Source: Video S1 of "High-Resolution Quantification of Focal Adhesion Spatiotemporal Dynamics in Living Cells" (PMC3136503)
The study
The authors build software that automatically detects, outlines and tracks focal adhesions, the protein complexes linking a cell to its surroundings, in time-lapse movies of living NIH 3T3 mouse fibroblasts, and measures their properties over time.

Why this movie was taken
It is the example of tracking for cells expressing wild-type Paxillin, a scaffold protein of focal adhesions, tagged with EGFP; no treatment is given. Cells were plated on fibronectin-coated coverslips and imaged by TIRF (60x objective), which lights only the zone next to the coverslip. Left panel: normalised raw EGFP-Paxillin image (grey, brighter means more signal). Right panel: the same image with each adhesion found by the software outlined in colour; a given adhesion keeps its colour as the movie plays, so colour marks identity only. Images were taken once per minute; the file has 198 frames and no printed clock. Scale bar 10 µm.

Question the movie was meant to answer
Where are the Paxillin-labelled adhesions in the cell, how does each change over time, and how well does the software outline and follow them?

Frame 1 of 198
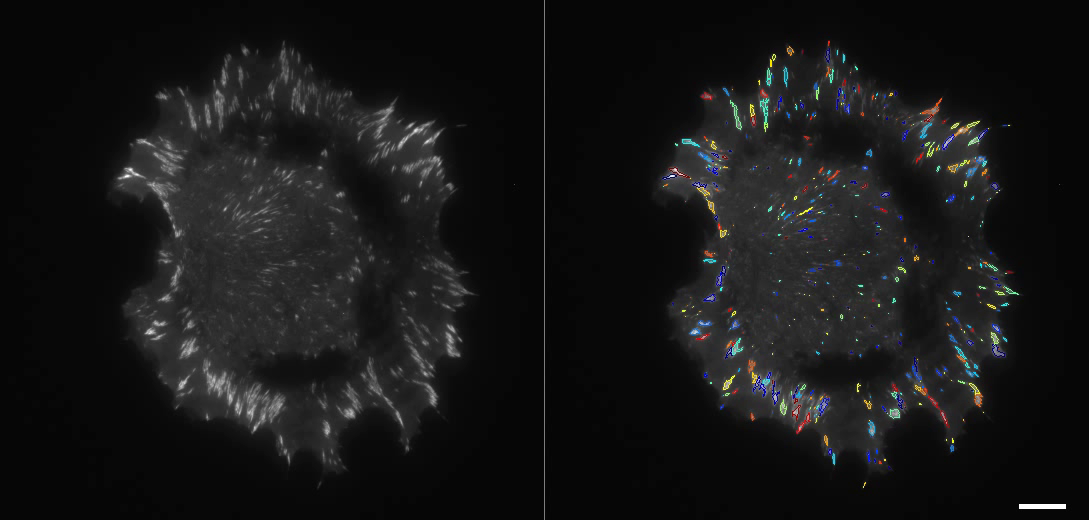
This is a single NIH 3T3 fibroblast gripping fibronectin through focal adhesions, where integrins bind the matrix outside and, through adaptors such as talin and vinculin, couple to actin inside. Paxillin is a scaffold in these complexes, so EGFP-Paxillin reports where they have assembled. From other work, small adhesions form beneath advancing lamellipodia; some disassemble within minutes, while others grow and elongate along the pull of actomyosin. Minute-by-minute imaging will follow this assembly, movement and loss, and test whether the software can keep each adhesion's identity.

The cell is already well spread, about 80 by 90 µm, with no single dominant front. Its strongest Paxillin accumulations form a peripheral belt of elongated adhesions pointing roughly radially, which suggests inward tension, although actin is not labelled. The edge bows inward between anchored projections, as expected of a contractile membrane held at discrete points. Under the cell body lie smaller, fainter streaks and dots, probably weaker or older contacts. A dark, adhesion-poor crescent separates the two populations; there the ventral membrane probably arches out of the TIRF field. The software outlines most bright peripheral adhesions, but leaves many faint central streaks unmarked and sometimes joins crowded neighbours. Turnover cannot be judged from one frame.

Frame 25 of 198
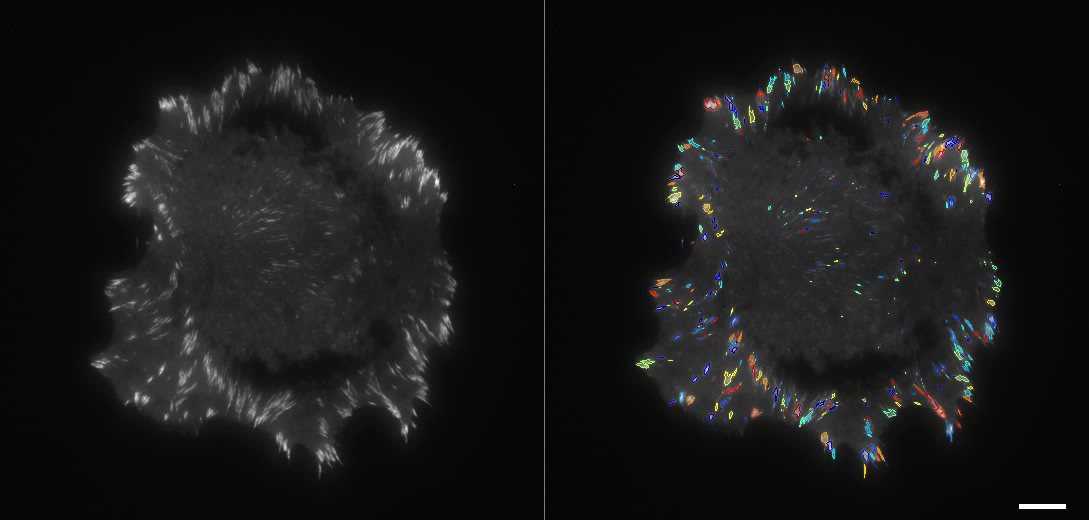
The fibroblast is becoming asymmetric, advancing on its lower-left flank while pulling in at the top and along much of the right side. The lower-left margin spreads by roughly 10 µm, mostly in the first 16 minutes. This is probably lamellipodial actin polymerisation, and small new Paxillin adhesions assemble in the territory it gains. Several older adhesions at the base of this protrusion keep their tracked identity and stay nearly in place, so the edge has moved past them.

The top and right edges withdraw by up to about 4 µm. One tracked adhesion at the top moves about 4 µm inward with the edge, suggesting sliding, in which Paxillin complexes lose material distally and gain it proximally under actomyosin pull. Adhesions along the upper-right margin brighten and crowd together as that edge draws in, consistent with reinforcement under tension.

Central streaks fade and about half lose their outlines. Bleaching cannot explain this, because the diffuse signal around them hardly changes and the whole-cell signal does not fall, so Paxillin has left these contacts. The right-hand dark crescent largely fills, probably as ventral membrane settles toward the coverslip.

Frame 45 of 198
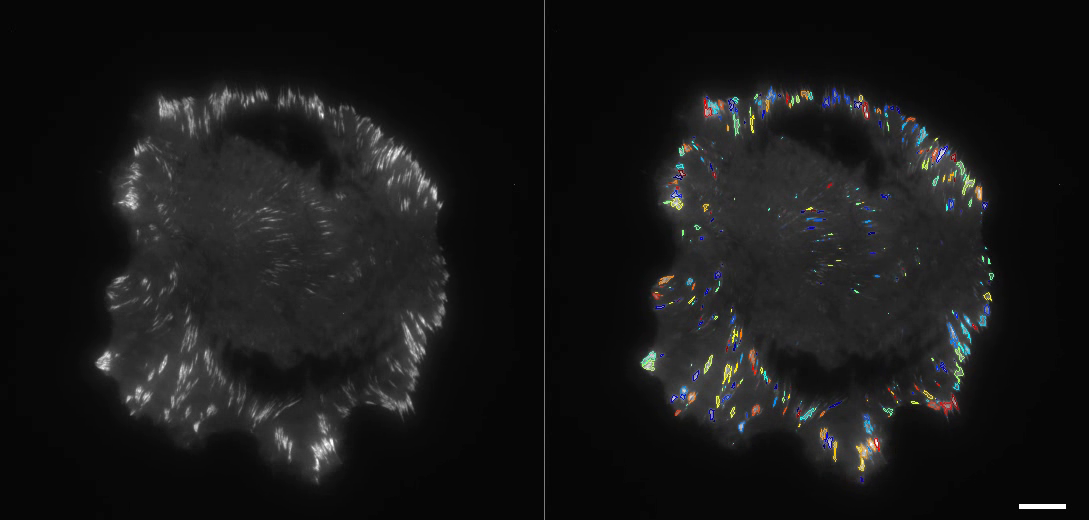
The fibroblast keeps withdrawing its top margin, and its adhesions slide in with the edge rather than letting go. One tracked adhesion at the very top keeps its identity while moving inward about 5 µm in 20 minutes, fairly steadily, which strengthens the sliding interpretation. Adhesions at the upper-left corner hold nearly still, so the margin between the anchored ends flattens into a smooth arc, probably drawn by contractile actin bundles. Behind it the adhesion-poor crescent widens and sharpens toward the upper right, suggesting that ventral membrane has lifted from the coverslip there.

The lower-right projections also draw in, by up to 4 µm, and their adhesions crowd along a straighter edge. The lower-left protrusion has largely stopped advancing, and its outermost adhesion enlarges and brightens, as expected of maturation under load. The bottom projection likewise gains Paxillin, whereas adhesions along its base thin out.

Central streaks no longer decline together: those on the left of the cell body keep fading, but several toward its middle brighten, lengthen and stay tracked, so these contacts are being remodelled rather than simply bleaching or dissolving.

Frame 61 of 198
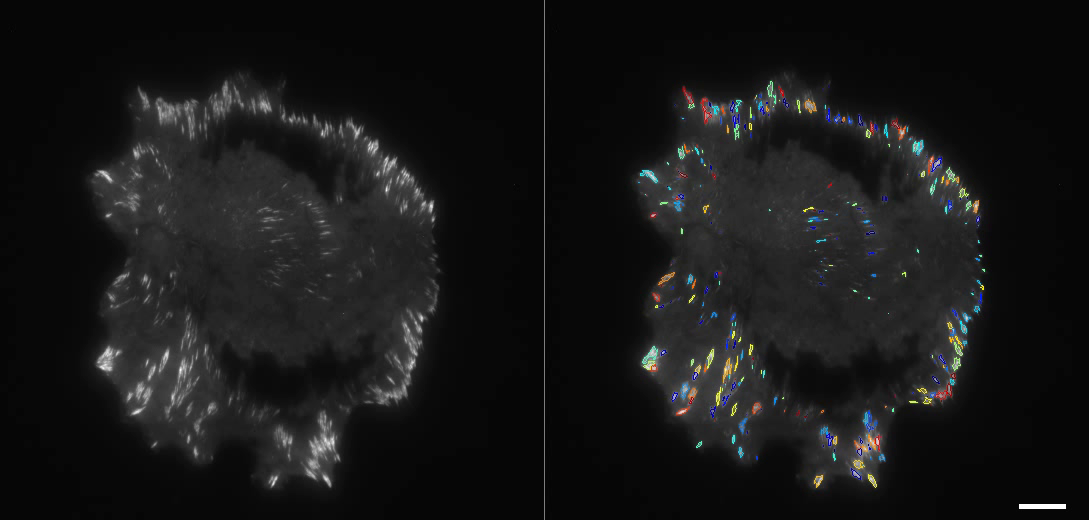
The fibroblast is now protruding from several sites on its left and bottom while its upper-right arc keeps retreating, so the asymmetry sharpens. At the upper-left flank the edge advances about 5 µm, and adhesion leads it: a Paxillin spot shows faintly beyond the visible lamella by frames 45-47 and stays put. Lamella reaches it within two or three minutes, and only then does the spot brighten severalfold and elongate along the protrusion axis. A spike at the upper-left corner behaves similarly. The first contact probably forms on a thin filopodium too faint to see; in other spreading fibroblasts, filopodial adhesions elongate when the lamellipodium overruns them (PMC4167701). The bottom projection broadens into two adhesion-tipped points, and late in the interval the left part of the top margin pushes out again, so the withdrawal there is now local.

Farther right along the top, tracked adhesions slide inward another 4-5 µm with the edge. The row at the base of the bottom projection largely loses Paxillin as the adhesion-poor crescent expands, suggesting disassembly and probably membrane lifting. Several central adhesions, by contrast, keep their identities and barely move, so sliding is confined to retracting margins, not whole-cell drift.

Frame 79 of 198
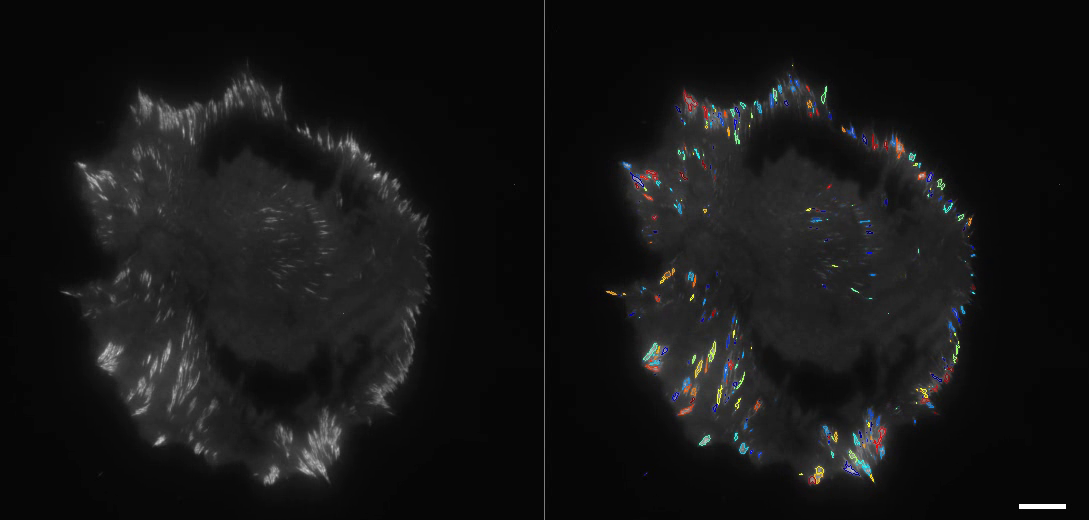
The fibroblast is shifting its adhesion investment toward the left and bottom while its right side keeps shrinking. At the upper-left flank the tip advances another 4 µm or so, and fresh Paxillin elongates at the new point, extending the cycle of protrusion, adhesion and maturation noted earlier. Farther down the left side a small lamella spreads first, then a slender, filopodium-like process appears at about frame 75 with a faint Paxillin streak already at its tip. The streak brightens and is tracked within minutes, so Paxillin is recruited about as soon as the process can be seen. Lamella fills the notch beside the bottom projection, whose adhesions brighten and crowd together, probably under growing load.

The right margin draws in about 2 µm at mid-height and nearly 5 µm along its upper part. Many adhesions along its upper and lower parts shrink, dim or lose their outlines, so retraction now includes net disassembly as well as sliding; the reinforcement there seen earlier was temporary. Central adhesions again stay in place, although some fade. The lower adhesion-poor region spreads toward the weakening right margin, probably as the membrane there lifts.

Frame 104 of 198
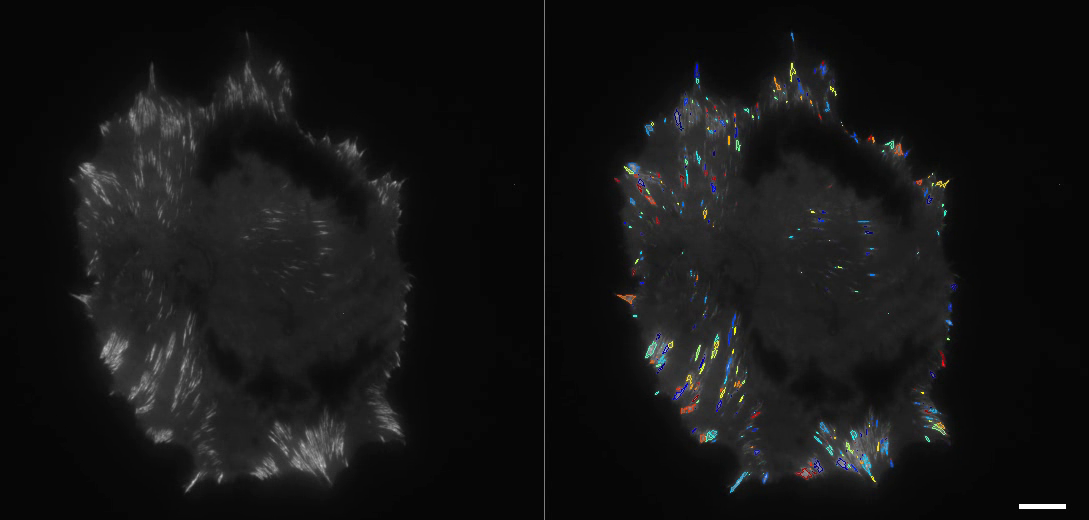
The fibroblast is filling in its left side and anchoring new corners while the right flank keeps retracting. Lamella advances about 5-6 µm into the deep left notch, so the earlier filopodium-like process becomes a short, broad-based point whose adhesion endures even as its tip draws back slightly. Its outline changes identity twice, a tracking break rather than Paxillin loss.

Thin spikes extend about 5-7 µm from the upper-left corner, the top and the lower left; each carries a tracked adhesion. At the lower left the Paxillin comes first: a short streak appears beyond the visible edge at about frame 80, lamella reaches it by about frames 87-90, and it then brightens roughly sixfold. A second isolated streak farther out is never reached and fades by frame 93. Anchorage by the arriving cell edge therefore seems to decide whether such a contact matures. Long Paxillin streaks accumulate behind the upper-left spike.

The right margin withdraws another 3-6 µm and its adhesions become sparse, but the lower-right corner protrudes from about frame 81 and gathers a fan of adhesions, so retraction there was not one-way. The edge above it then bows inward, as expected of contraction between anchors. The lower adhesion-poor region shrinks slightly while the upper one enlarges, so lifted membrane probably shifts rather than simply settling.

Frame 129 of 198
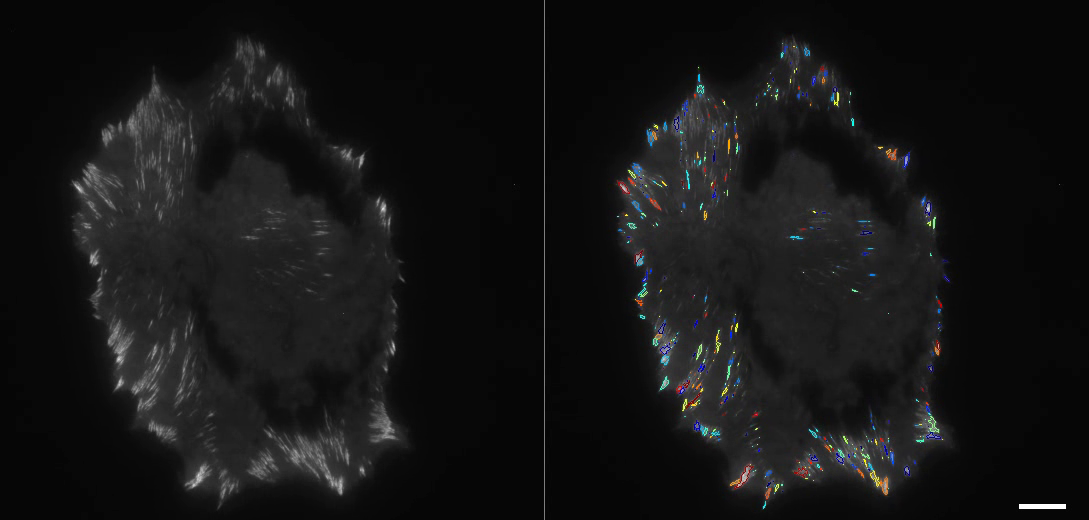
The fibroblast is turning thin processes at its top and bottom into broader, multiply anchored lobes while its upper-right and right margins keep contracting. At the top, lamella fills in around the earlier spike mostly within the first eight minutes, by about frame 112, and small Paxillin adhesions appear beside the spike from about frame 108 and then elongate, as expected of nascent contacts maturing behind advancing actin. The bottom-left spike likewise gives way to a wider front with two adhesion-tipped points, and lamella advances up to 5 µm between the bottom projection and the lower-right corner.

Not every new anchor holds. The left-hand point draws back about 3 µm, and its tracked adhesion moves inward with it, so sliding also occurs on the flank that had been advancing. At the right, the upper corner retreats nearly 6 µm and its fan collapses into compact bright streaks nearly parallel to the edge, suggesting that tension now runs along the margin.

Central adhesions stay in place, and one lengthens by about frame 117, so contacts there can still grow. The lower adhesion-poor region first fills further, then reopens toward the right margin, probably reflecting renewed ventral membrane lifting.

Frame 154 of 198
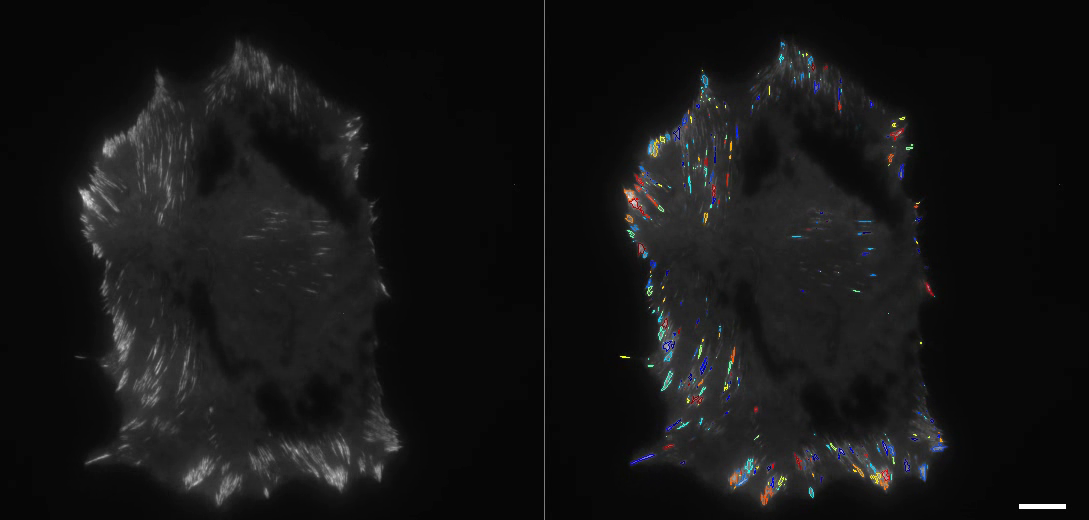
The fibroblast reverses its retreat at the upper right while the straight right margin below keeps shortening its grip. From about frame 140, lamella fills the concavity between the top lobe and the upper-right corner, advancing up to 7 µm, and new, small Paxillin adhesions line the advanced corner, so protrusion can restart where contraction had dominated.

Lower down, the right edge draws in another 4-5 µm. The compact streaks near its top dim and largely vanish, so that tension-aligned state was short-lived. One tracked adhesion there slides inward and then disassembles, whereas another lower on the edge slides about 4 µm but persists.

At the lower left, lamella spreads up to 12 µm into the notch, mostly between frames 143 and 149, then a spike extends within some four minutes carrying a long adhesion, probably along an actin bundle. On the left, an isolated Paxillin spot appears beyond the edge by frame 143, and a thin process linking it to the cell becomes visible only two or three minutes later, so adhesion again shows ahead of the cell body. The upper-left flank's bright tip retracts about 1 µm, and the flank below it 2-3 µm. Central adhesions mostly stay put and keep their identities.

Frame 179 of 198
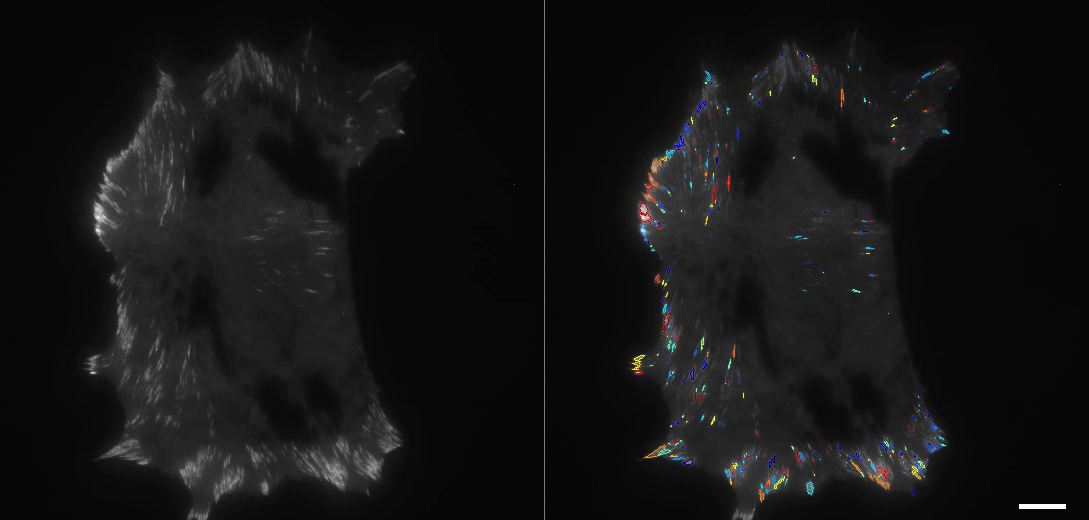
The fibroblast reaches out at the upper right and, minutes later, lets go of most of its right side. A thin veil of lamella already spreads from the upper-right corner by frames 161-163 and has advanced several micrometres by frame 166. Meanwhile the right margin creeps inward and its small upper contacts fade. The persistent adhesion noted on that margin slides in about 3 µm, dims from about frame 163 and is gone at frame 167. Only then does the margin beside it recoil, by about 4 µm in three minutes, into a smooth arc with almost no Paxillin between the two corners, probably as contractile tension wins once the last anchor fails. The lobe goes on to roughly 15 µm; older corner adhesions stay behind it while new streaks assemble toward its tip. Because the lobe starts before the recoil, the release did not launch it, though it may have helped it extend, and the protrusion may itself have loaded the failing anchors.

The upper-left flank retracts about 3 µm with its bright adhesions sliding inward and crowding along the edge. Lamella widens the thin left process, which gains neighbouring contacts and then draws back, the lower-left spike becomes a wedge, and a bottom process leaves the field. Central adhesions hold, though fewer stay outlined; the retreating right edge now lies close to them.

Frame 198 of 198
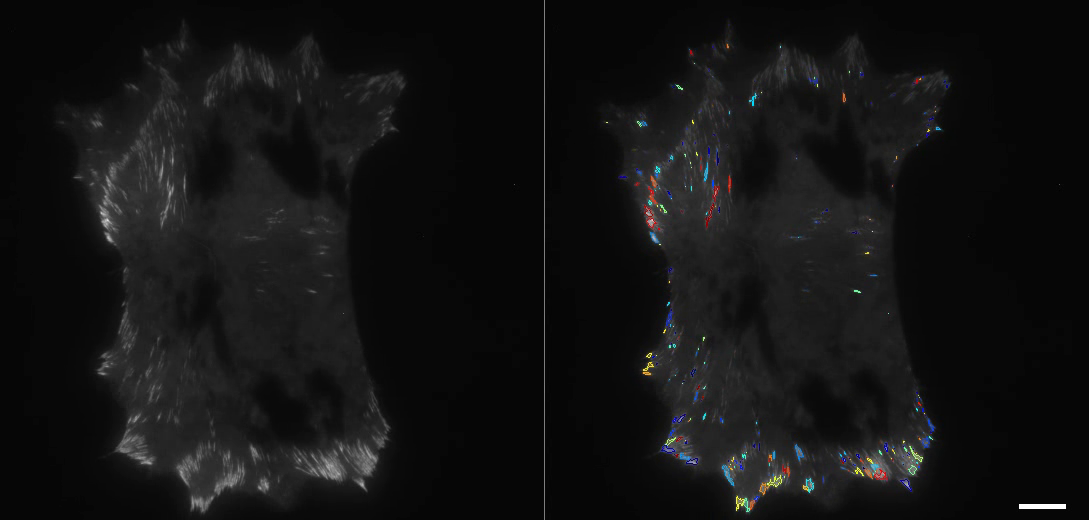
The fibroblast reverses retraction at its upper left, launching a broad protrusion past its old anchors. It starts at the corner at about frames 180-181 and spreads along the flank after frame 188, reaching roughly 13 µm. This is probably renewed actin polymerisation. Small Paxillin adhesions appear near the new front within minutes, while the bright flank adhesions behind it slide inward 1-2 µm and, once the edge has passed them, dim by about a quarter and shrink or disappear toward the corner. That fits anchors losing load, though tension is not measured; the cell as a whole dims much less over these minutes, so bleaching is not the main cause. The top spike also widens into a lobe with several adhesions.

Elsewhere the cell draws in: the lower-left wedge, the left flank and its process each withdraw 2-3 µm, and the bottom process re-enters the field. The right margin barely moves, so its recoil has ended.

Sparse central adhesions persist, one tracked throughout. The software follows isolated contacts well, but faint new ones are patchily outlined and neighbouring streaks behind the upper-left flank merge.

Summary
NIH 3T3 fibroblasts grip fibronectin through integrin-based adhesions, where Paxillin serves as a scaffold. From other work, actin polymerisation drives protrusion and founds small adhesions, while actomyosin pull matures, slides or dismantles them. The movie fits this scheme, although neither actin nor force is labelled.

At 0 min (frame 1) the cell is broadly round, with a radial belt of peripheral adhesions and many central streaks. By 44 min it has advanced at the lower left, while its top margin withdraws and carries adhesions inward. From about 45 to 105 min new points appear at the left, top and bottom, some with Paxillin visible before the lamella arrives, and lamella fills the left notches. The right margin retreats on balance, about 25 µm at mid-height by the end. The upper-right corner begins to protrude at about 160 min; the last mid-margin anchor vanishes at about 166 min and the edge recoils. From about 180 min the upper left protrudes past its old anchors. The cell ends with concave sides held between adhesive corners; its area hardly changes throughout.

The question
The movie answers this partly. Location is clear: Paxillin adhesions concentrate at the periphery, increasingly at corners and protrusions, with a sparser central set (frames 1, 104, 198). Change over time is also clear for isolated adhesions: new ones appear at or just ahead of advancing tips and elongate (45-61, 79-104), margin adhesions slide inward with retraction (25-61) and some disappear (154-179), while central ones stay nearly still. Judged by local contrast, the software outlines nearly all strong adhesions but only about one-fifth to two-fifths of the faintest outlinable ones; it merges crowded neighbours (1, 198) and broke one identity twice between frames 79 and 104. Without manual reference outlines, its accuracy cannot be measured here. Mean cell signal falls by about a quarter over the movie, so bleaching may bias late detection.

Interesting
Paxillin spots sometimes appear beyond the visible edge, stay put, and mature only when lamella reaches them (frames 45-55, 80-100); one that is never reached fades by frame 93. This fits work in which filopodial adhesions grow on contact with the lamellipodium (PMC4167701). The order is clear, the filopodium inferred. Imaging actin and membrane with Paxillin every few seconds, with lamellipodia blocked by an Arp2/3 inhibitor, would test it.

Central adhesions persist while the edge is rebuilt; one stays within about 1 µm from frame 20 to the end. Fibrillar adhesions are one candidate, but in other fibroblasts their α5β1 integrin translocates centripetally and overlaps little with phosphorylated Paxillin (PMC7328166), so stable focal adhesions are as likely. Co-imaging tensin and α5 integrin, with Paxillin FRAP, would tell.

Upper-right protrusion starts about five minutes before the right margin recoils (frames 161-168), so released tension cannot have triggered it; protrusion may load the last anchors, or both may follow a shared contractile change. This is one event. Laser-cutting the margin while imaging actin and a membrane-tension probe, and measuring lags across many cells, would test it.

Dark, adhesion-poor zones between the cell centre and periphery open, close and shift within tens of minutes (frames 1, 25, 45, 104, 154); a similar ring surrounds the centre of the Paxillin-S178A cell in the same study. Ventral membrane may arch off the coverslip as tension is redistributed. The changes are clear, the cause moderately likely; organelles excluding cytoplasm are an alternative. A membrane marker with variable-angle TIRF or interference reflection, plus myosin inhibition, would distinguish them.

